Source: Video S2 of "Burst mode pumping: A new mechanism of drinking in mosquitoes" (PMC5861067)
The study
The authors use synchrotron x-ray imaging and fluid-mechanical modelling to study how mosquitoes move liquid food with two in-line muscular pumps in the head, the cibarial pump (upstream) and the pharyngeal pump (downstream, leading to the esophagus).

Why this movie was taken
It compiles drinking sequences used for pump timing measurements. Wild-caught female Aedes (A. vexans or A. cinereus, pooled) were glued to a pin by the thorax, with the proboscis tip in a drop of 5% glucose containing iodine. X-rays (33.25 keV) were tuned so that the iodine-marked liquid absorbs strongly: darker means more liquid. No genetic marker or drug. Single lateral (side) view of the head; the number at lower left appears to be the sequence number. A camera date and clock are printed at the top. Recorded at 30 frames/s; field of view 1.3 x 1.0 mm. Title cards and repeated frames occur; whether playback is real time is unsure.

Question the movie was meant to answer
How does the liquid in the head change over time during drinking, and how are any changes in different places related in timing and size?

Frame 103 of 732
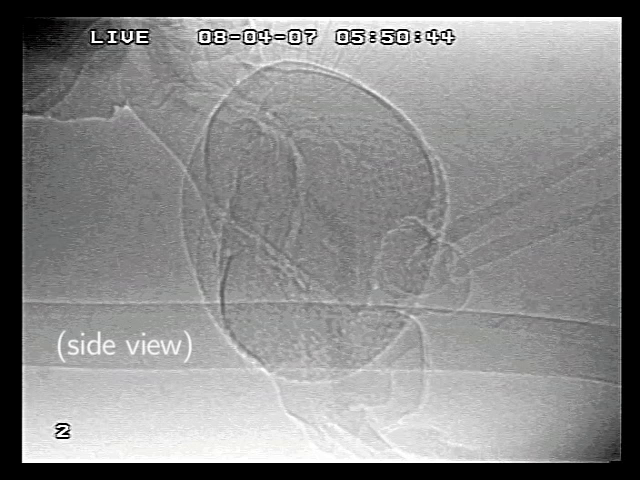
A female mosquito drinks through a long, narrow food canal in her proboscis, drawing liquid with two muscular pumps in series. From other work, dilator muscles running from the clypeus lift the wall of the cibarial pump, lowering its pressure so liquid enters. When they relax, the stiff cuticle springs back and pushes the liquid onward. The larger pharyngeal pump, behind the brain, is opened by its own dilators and empties into the esophagus. Valves and the relative timing of the two pumps should keep flow moving inward. Iodine in the sugar meal makes each filling visible as darkening, so the experiment can ask whether the chambers alternate, overlap or change stroke size.

In this side view, the faceted compound eye overlies much of the head, the antennae leave its front, and the clypeus and proboscis base lie below. The elongated outline at the back of the head, toward the neck, is probably the pharyngeal pump region. Neither pump holds an obvious dark pool, so both seem to contain little liquid: she may be between strokes or not yet drinking, which one frame cannot settle. The thin dark line at the rear of the head could be a liquid film, but x-ray edge contrast from cuticle is equally plausible.

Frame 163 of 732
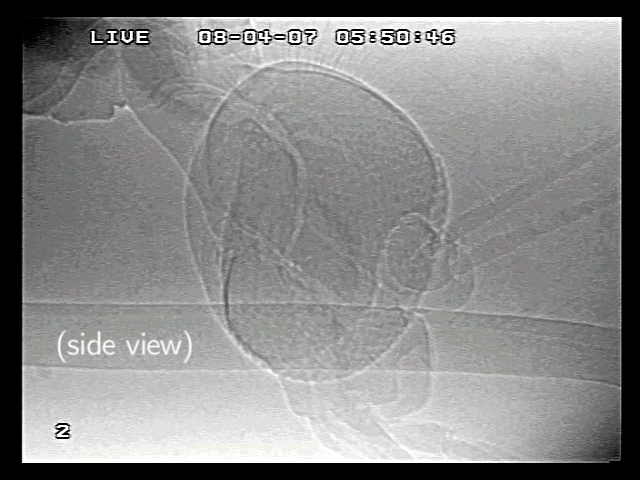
Over about two seconds of real time she goes from small, regular pump strokes to one very large one. At first the wall of the pharyngeal pump, at the back of the head, shifts briefly about every 0.3 s with hardly any darkening, and after these shifts a faint dark patch moves down the neck toward the thorax. Each is probably a small mouthful passed to the esophagus. Roughly three strokes a second is close to the 3.9 ± 1.2 Hz measured in feeding Aedes togoi (PMC4604556), so she is already drinking.

The fourth wall shift comes on the same beat, but now the pump keeps expanding. The cibarial region behind the clypeus darkens, and over roughly a quarter of a second the pharynx swells with iodine-marked liquid into a pool about 0.16 mm across, many times darker overall than any earlier stroke. Dilator muscles are probably holding its walls apart. The pool is then lost in less than 0.07 s, and a dark column appears at once in the neck and stays, as expected if the pharynx has emptied into the esophagus.

The neck turns paler while the pharynx fills, so little liquid is leaving then. The head also moves about 20 µm forward, away from the fixed thorax, and slides back after expulsion.

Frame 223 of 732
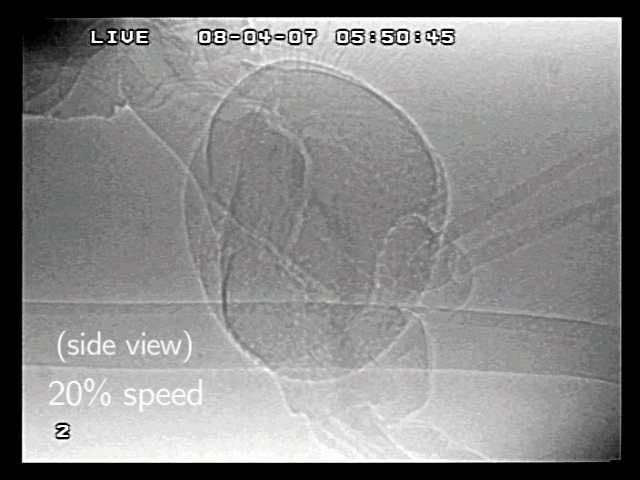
After the large stroke she rests her pumps for nearly a second, and the movie then returns to the start of that stroke at 20% speed. In the rest of the full-speed run the pharyngeal wall no longer shifts rhythmically and the column in the neck stays evenly dark. The small strokes have therefore stopped while the esophagus probably still holds the delivered liquid.

In the slowed replay, which now covers about 0.2 s of her time, the cibarial pump leads. The pharyngeal wall makes its first small shift at nearly the same moment as a dark streak forms behind the clypeus, where the cibarial pump should lie. Only about 0.06 s later does the upper end of the pharyngeal outline begin to darken. The cibarial dilators have probably drawn in liquid first, with the pharynx starting to open and then receiving it, though the wall shift suggests that the two sets of muscles are recruited almost together. In Aedes togoi and Anopheles sinensis the cibarial pump also expands before the pharyngeal pump (PMC4604556).

The neck grows paler through this stretch, before much liquid has reached the pharynx. Esophageal contents may be moving on toward the thorax, or gas may be taking their place; the image cannot tell these apart.

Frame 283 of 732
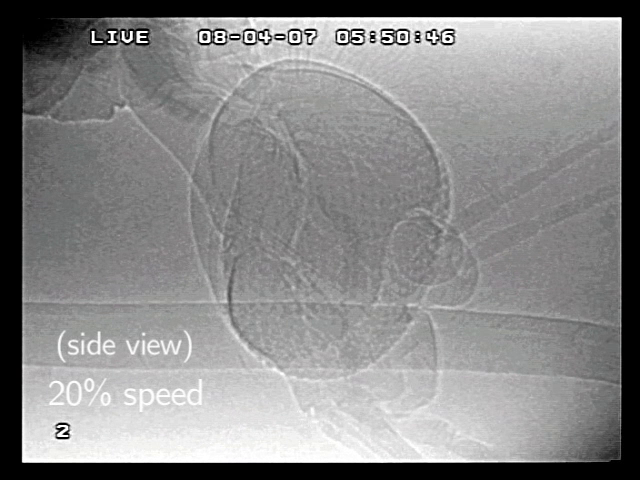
The mosquito completes the large stroke. Iodine-marked liquid darkens the upper, rear part of the pharyngeal outline into a rounded pool that keeps growing until the last moment, for about 0.26 s in all, as dilator muscles probably hold the walls apart. The pool then collapses within about one recorded frame, 0.03 s or so, and a dark column appears in the neck at the same instant and remains. The pharynx has almost certainly forced its contents into the esophagus. Emptying is several times faster than filling, as expected if stretched cuticle recoils once the muscles relax.

The cibarial pump, which began to fill first, stays dark and deepens throughout the pharyngeal expansion, and a slanting band joins it to the pool. Liquid is probably running through the cibarial chamber and the linking passage while both pumps are open, so this stroke is overlapping filling rather than simple alternation. The cibarial darkening then fades over about 0.1 s around the time the pharynx empties; the head moves too much at that moment to show which chamber empties first.

The head is pushed forward during filling and starts back when the pool collapses, so its movement goes with the stroke. Neck muscles could drive it, or the swelling pump could press on the tissue around it.

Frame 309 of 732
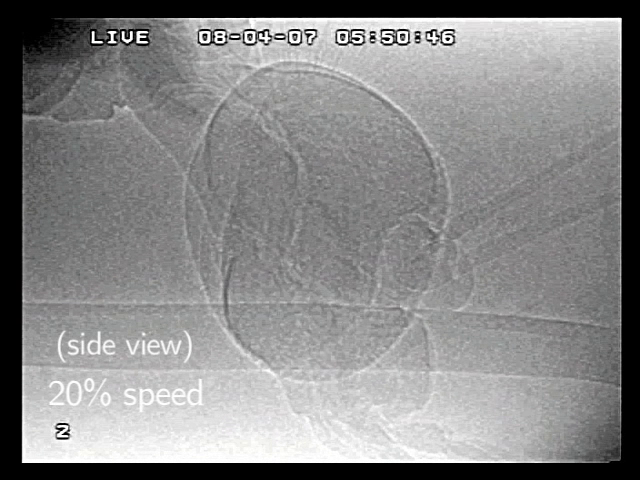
The mosquito rests between strokes, with her pumps closed and her esophagus still loaded. In these roughly 0.17 s of her time neither the pharyngeal outline nor the cibarial region gains liquid. The slanting band between the mouthparts and the pharyngeal pump looks a little darker and then paler, but the whole lower image flickers with it, and against its immediate surroundings the band hardly changes. I therefore see no second filling.

The dark column in the neck keeps its strength, so the delivered liquid has neither been sucked back nor visibly moved on. A valve at the rear of the pharynx could be holding it there; other work describes a posterior pharyngeal valve formed by the pump's own plates (PMC4604556). The pharyngeal wall makes none of the small shifts that marked the strokes before the large one, though this stretch is shorter than one such beat.

The head settles slowly back toward the thorax while the antennal base and neck folds follow. This is recovery from the forward push of the stroke, or a change of posture, and not pumping.

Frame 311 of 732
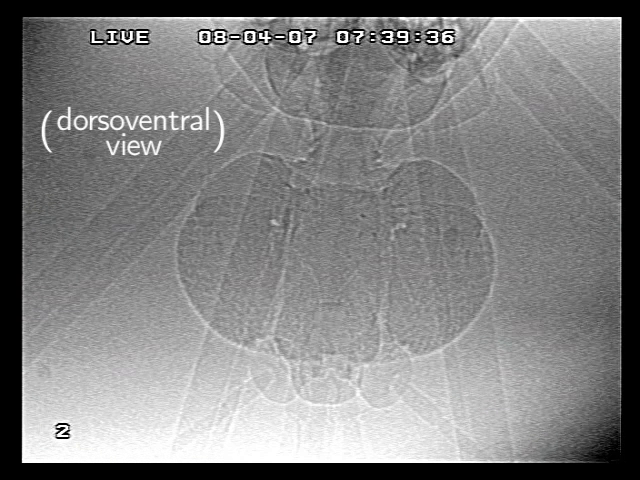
The movie now cuts to a separate recording seen from above or below, with the clock almost two hours later, so the difference from the last frame is not a pump event. This may be another mosquito or the same one remounted.

The two compound eyes flank the head, the neck joins it to the thorax behind, and the rounded clypeus sits between the antennal bases in front. The cibarial pump should lie on the midline near the clypeus, and the pharyngeal pump farther back between the eyes. Neither place holds a distinct dark pool, so both probably contain little iodine-marked liquid. A broad dark band on the midline at the front of the thorax is probably liquid already swallowed into the esophagus or its diverticula, although overlapping muscle could contribute. The paired lengthwise lines beside the midline could be cuticle, tracheae or muscle edges.

This angle can show the pharynx widening sideways. The cibarial wall is lifted roughly along the beam, so its filling should appear mainly as darkening.

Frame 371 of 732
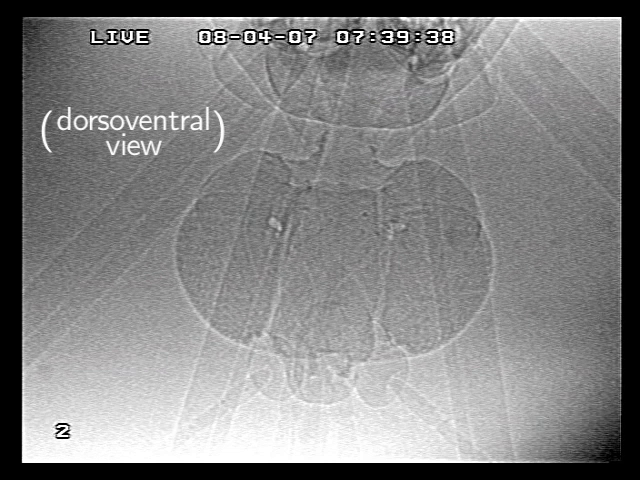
The mosquito completes no visible pump stroke in these two seconds, but liquid is probably being moved in the foregut behind the head. Between the eyes, neither pump region gains any darkness. The dark midline band at the front of the thorax shortens and extends again, then pales and withdraws rearward over the last half second or so, leaving the front of the thorax and the neck paler than at any time before. Gut-wall contractions could be carrying liquid toward the crop, where mosquitoes are known to direct sugar meals (PMC11686040). Gas entering the front of the foregut would also look pale, so I cannot be sure that liquid alone has moved. Because no pharyngeal filling is seen before the change, it is not the result of a stroke.

As the band withdraws, the neck folds shift, and at the very end the clypeal region begins to move while the eye outlines stay nearly fixed, so neck muscles are probably starting to tilt the head. Small strokes like those in the side view, which moved the pharyngeal wall but hardly darkened it, could still escape this angle.

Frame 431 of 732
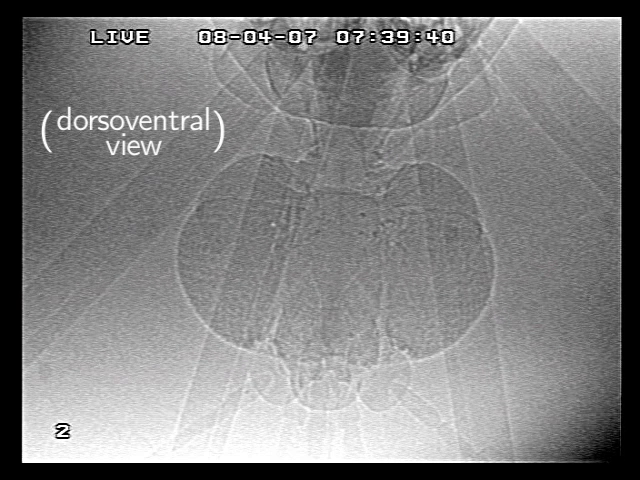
The mosquito completes a large pump stroke, with the cibarial pump leading. A small dark pool forms near the clypeus about 0.1 s before anything darkens at the back of the head. The pharyngeal pump then fills into a soft-edged oval on the midline that extends toward the neck, and both chambers hold liquid together until just before it empties. At its largest the pharyngeal pool is about 0.17 by 0.12 mm, against about 0.11 by 0.06 mm for the cibarial pool. This points to a much larger pharyngeal volume, though depth along the beam also matters. The pale front of the thorax persists all through filling.

The pharyngeal pool is almost gone within about 0.07 s of its peak, and the thoracic band starts to darken at the same time, which strengthens its reading as foregut liquid. The band goes on darkening and reaching forward for about another second. Gut contractions may be redistributing the bolus.

A second, very weak stroke follows about half a second after the large one. The cibarial streak darkens again over some 0.2 s, then fades as a faint trace crosses the pharyngeal midline for a single sampled moment. She has probably taken another ordinary, small mouthful, so pumping did not stop after the large stroke.

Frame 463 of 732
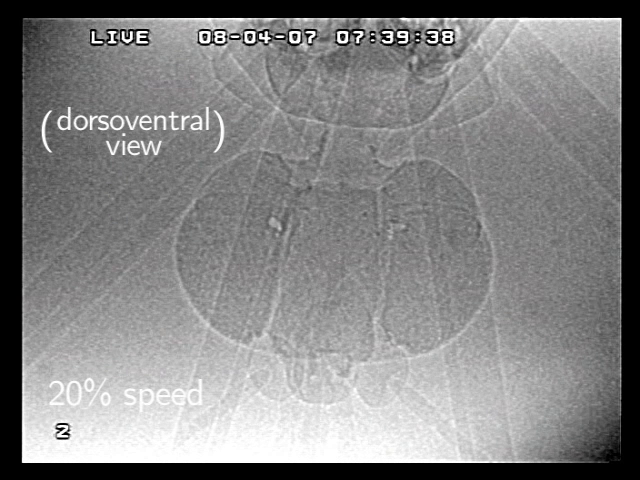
The mosquito is between visible pump strokes, and her head begins to tilt while the foregut holds little liquid near its front end. The clock has jumped back from :40 to :38 and playback is at 20% speed, so these frames span only about 0.2 s of her time. The paler front of the thorax is therefore an earlier state, not liquid draining away, and its contrast with the dark band at :40 fits the idea that liquid reached the foregut in between.

Neither pump region gains a dark pool. The clypeus draws back slightly and a fine arch just behind it fades while the eye outlines hold still, so neck muscles are probably pitching the head. The arch could be a cibarial wall or other cuticle turning out of edge-on view, and without darkening it is not evidence of filling. The front of the thorax stays evenly pale, so the foregut makes no clear movement just before the stroke.

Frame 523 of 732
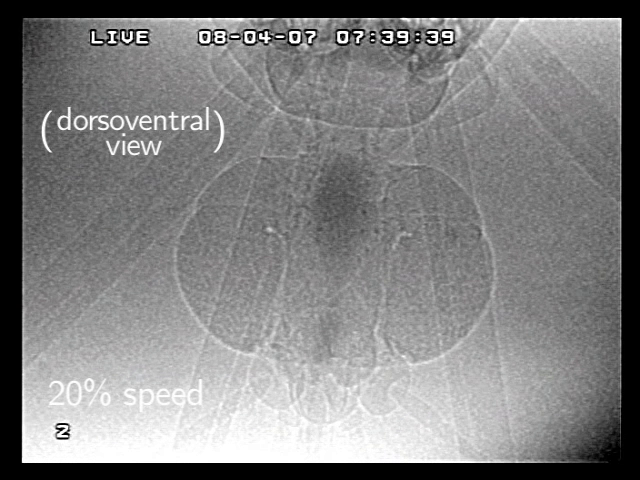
The mosquito is filling both pumps in sequence, and the cibarial pump leads. Over about 0.4 s of her time, iodine-marked liquid first darkens the midline near the clypeus. Roughly 0.1 s later a faint pool appears at the rear of the head, where the pharyngeal pump then widens and extends forward into a large, dark oval. This slowed replay shows the large stroke seen at full speed and confirms its order.

The cibarial pool stays dark all the way through and deepens somewhat while the pharynx grows to several times its projected area. There is no clear emptying and refilling in between. The cibarial chamber is probably held open by its own dilators and works as a passage, with suction from the expanding pharynx drawing liquid through it. The pharynx therefore need not be filled only by what the smaller pump can hold at once.

No dark column reaches the front of the thorax, which instead becomes slightly paler, so the pharynx is still accumulating liquid, perhaps behind a closed esophageal outlet. The head moves forward by about 10 µm or so as the pumps fill, away from the thorax, or pitches in a way that looks the same from this angle.

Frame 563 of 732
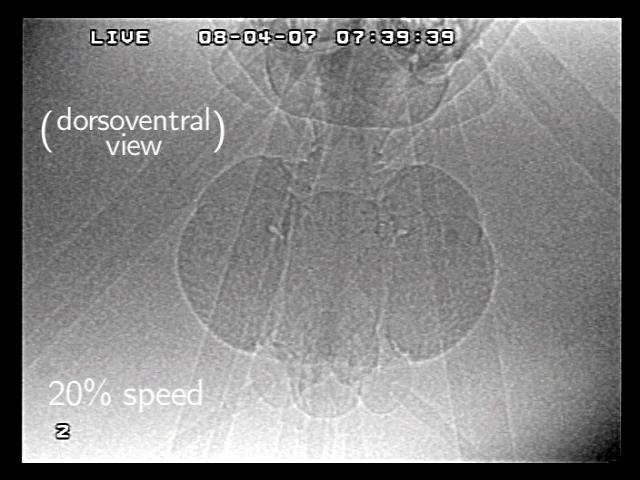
The mosquito empties first her cibarial pump, then her pharyngeal pump, completing the stroke whose filling I just described. The cibarial streak is mostly lost while the pharyngeal pool is at its darkest, and over the same few hundredths of a second the pharynx gains about as much total darkening as the cibarial pump loses. The upstream chamber has probably squeezed its last contents downstream. About 0.03 s later the large pool collapses, going from nearly full to empty in about 0.05 s, against about 0.27 s for filling. Elastic recoil of the pharyngeal walls once the dilator muscles relax probably explains the difference.

The midline at the front of the thorax darkens exactly as the pool disappears, which strongly supports the thoracic band as liquid in the esophagus or its diverticula. It keeps darkening slowly afterwards, so liquid is probably still spreading there by contraction of the gut wall. A valve between the pumps could prevent backflow, but none is visible.

The pharynx stays empty for the remaining 0.18 s or so. Near the end a faint darkening returns behind the clypeus, perhaps the cibarial pump starting to refill. The rear margin of the head stands out again mainly because the dark pool no longer covers it.

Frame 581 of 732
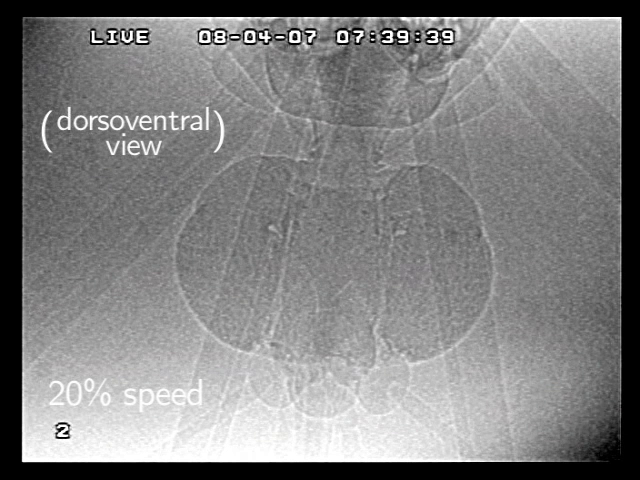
The mosquito probably holds a small new load in her cibarial pump, while her pharyngeal pump stays closed. Over about 0.12 s of her time, the midline just behind the clypeus keeps a faint dark streak, weaker than in the large stroke but clearly darker than just after that stroke emptied. The rear of the head, where the large pharyngeal pool stood, gains no matching darkening. The upstream chamber is leading again, its dilator muscles drawing liquid in before the pharynx opens. This is probably the slow cibarial filling that came before the weak stroke seen at full speed, and it takes longer and reaches less than the filling that began the large stroke.

The dark band at the front of the thorax persists and is slightly stronger, so the liquid just delivered remains in the foregut, with no visible reflux into the pharynx. The antennal bases come into clearer outline and the rear head margin shifts slightly while the eyes barely move, probably a small change in head pitch and antennal posture rather than pumping.

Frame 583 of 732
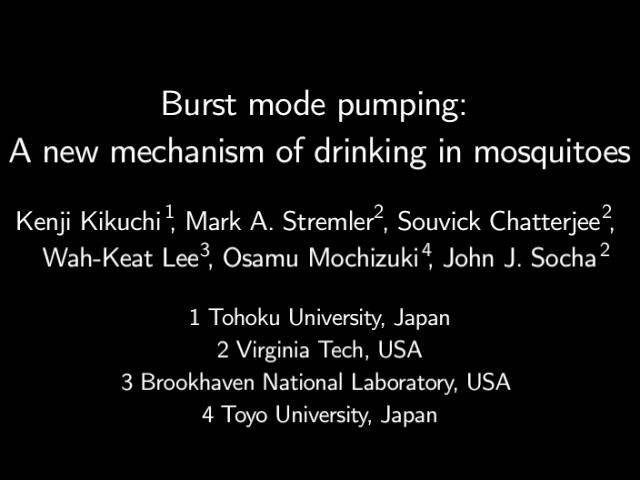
The mosquito is no longer on screen: the recording ends and a title card follows, so pumping neither stopped nor changed here. The replay ends with a small load still in the cibarial pump; at full speed a faint pharyngeal filling came next.

The card names the authors' interpretation, "burst mode pumping", which is their claim rather than new evidence. It fits what both views show: one pharyngeal filling far larger than anything else in the clip, which emptied within a few hundredths of a second into the foregut. In both views the cibarial pump darkened first and stayed filled while the pharynx expanded. The side view also holds a comparison, because at least three small strokes about 0.3 s apart came before the large one, and the large one began on the next beat. The mosquito therefore seems to enlarge and prolong one pharyngeal stroke within her ordinary rhythm. The greater expansion could briefly produce strong suction, probably at a high muscular cost, but neither pressure nor effort is measured here.

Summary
The mosquito moves liquid with two pumps in series. From other work, dilator muscles enlarge each chamber to draw liquid in, and elastic cuticle recoils to push it on. In side view (05:50:44–:47, then a 20% speed replay) she first makes small strokes about 0.3 s apart: the pharyngeal wall shifts, hardly any liquid shows, and faint patches pass down the neck. The next beat becomes a very large stroke. The cibarial pump darkens, about 0.06 s later the pharynx begins to fill, and it swells for about 0.26 s. The pool then vanishes in about 0.03 s as a dark column appears in the neck, probably liquid in the esophagus. No stroke is visible for the next second or so.

In the dorsoventral recording (07:39:36–:40, then replayed from :38), the front of the foregut pales, and then a similar stroke occurs. The cibarial pump leads by about 0.1 s, the pharynx fills for about 0.27 s, the cibarial pump empties, and the pharynx empties in about 0.05 s as the front of the thorax darkens. About half a second later the cibarial pump refills faintly and a very weak pharyngeal stroke follows. The recording ends with a title card.

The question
This movie answers the question for the large stroke. Liquid fills the cibarial pump first and the pharyngeal pump 0.06–0.1 s later. Both then hold liquid together, and the pharynx empties several times faster than it filled, straight into the foregut. Both views agree on order and timing (side-view replay frames 205–265, dorsoventral replay 463–535, full speed 373–387). The cibarial pump stays filled throughout the pharyngeal expansion. In dorsoventral view it empties about 0.03 s before the pharynx, which gains about as much darkening as it loses. The largest pharyngeal pool measures about 0.19 by 0.13 mm, the cibarial pool about 0.11 by 0.06 mm; true volumes are not measured. Small strokes occur before the large one in side view and once after it in dorsoventral view, but they are too faint here for their phase or volume to be measured. With one large stroke per recording, variability is unknown.

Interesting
First, the large stroke begins on the beat of the small ones, and the small ones then stop for at least a second in side view. The same rhythm generator may simply prolong one pharyngeal dilation, then pause while the foregut is full. Confidence is moderate for the beat, low for the cause, as only three small strokes come before it. Muscle recordings from both pumps across many large strokes would test it.

Second, the front of the foregut pales before or as the pharynx fills in both views, then darkens at expulsion. The gut may clear space for the coming load, or gas in the line may look pale and itself provoke a large stroke. I am fairly confident of the paling, not of its cause. The authors' legend to Video S6 associates some large strokes with air in the system, so feeding with and without added bubbles would be a direct test.

Third, the head moves about 10–20 µm forward from the thorax as the pumps fill, in both views. The swelling pharynx may push it, or neck muscles may act with the pump. Confidence is low on cause, since pitch could mimic the shift. Fixing the head and comparing strokes would separate these.

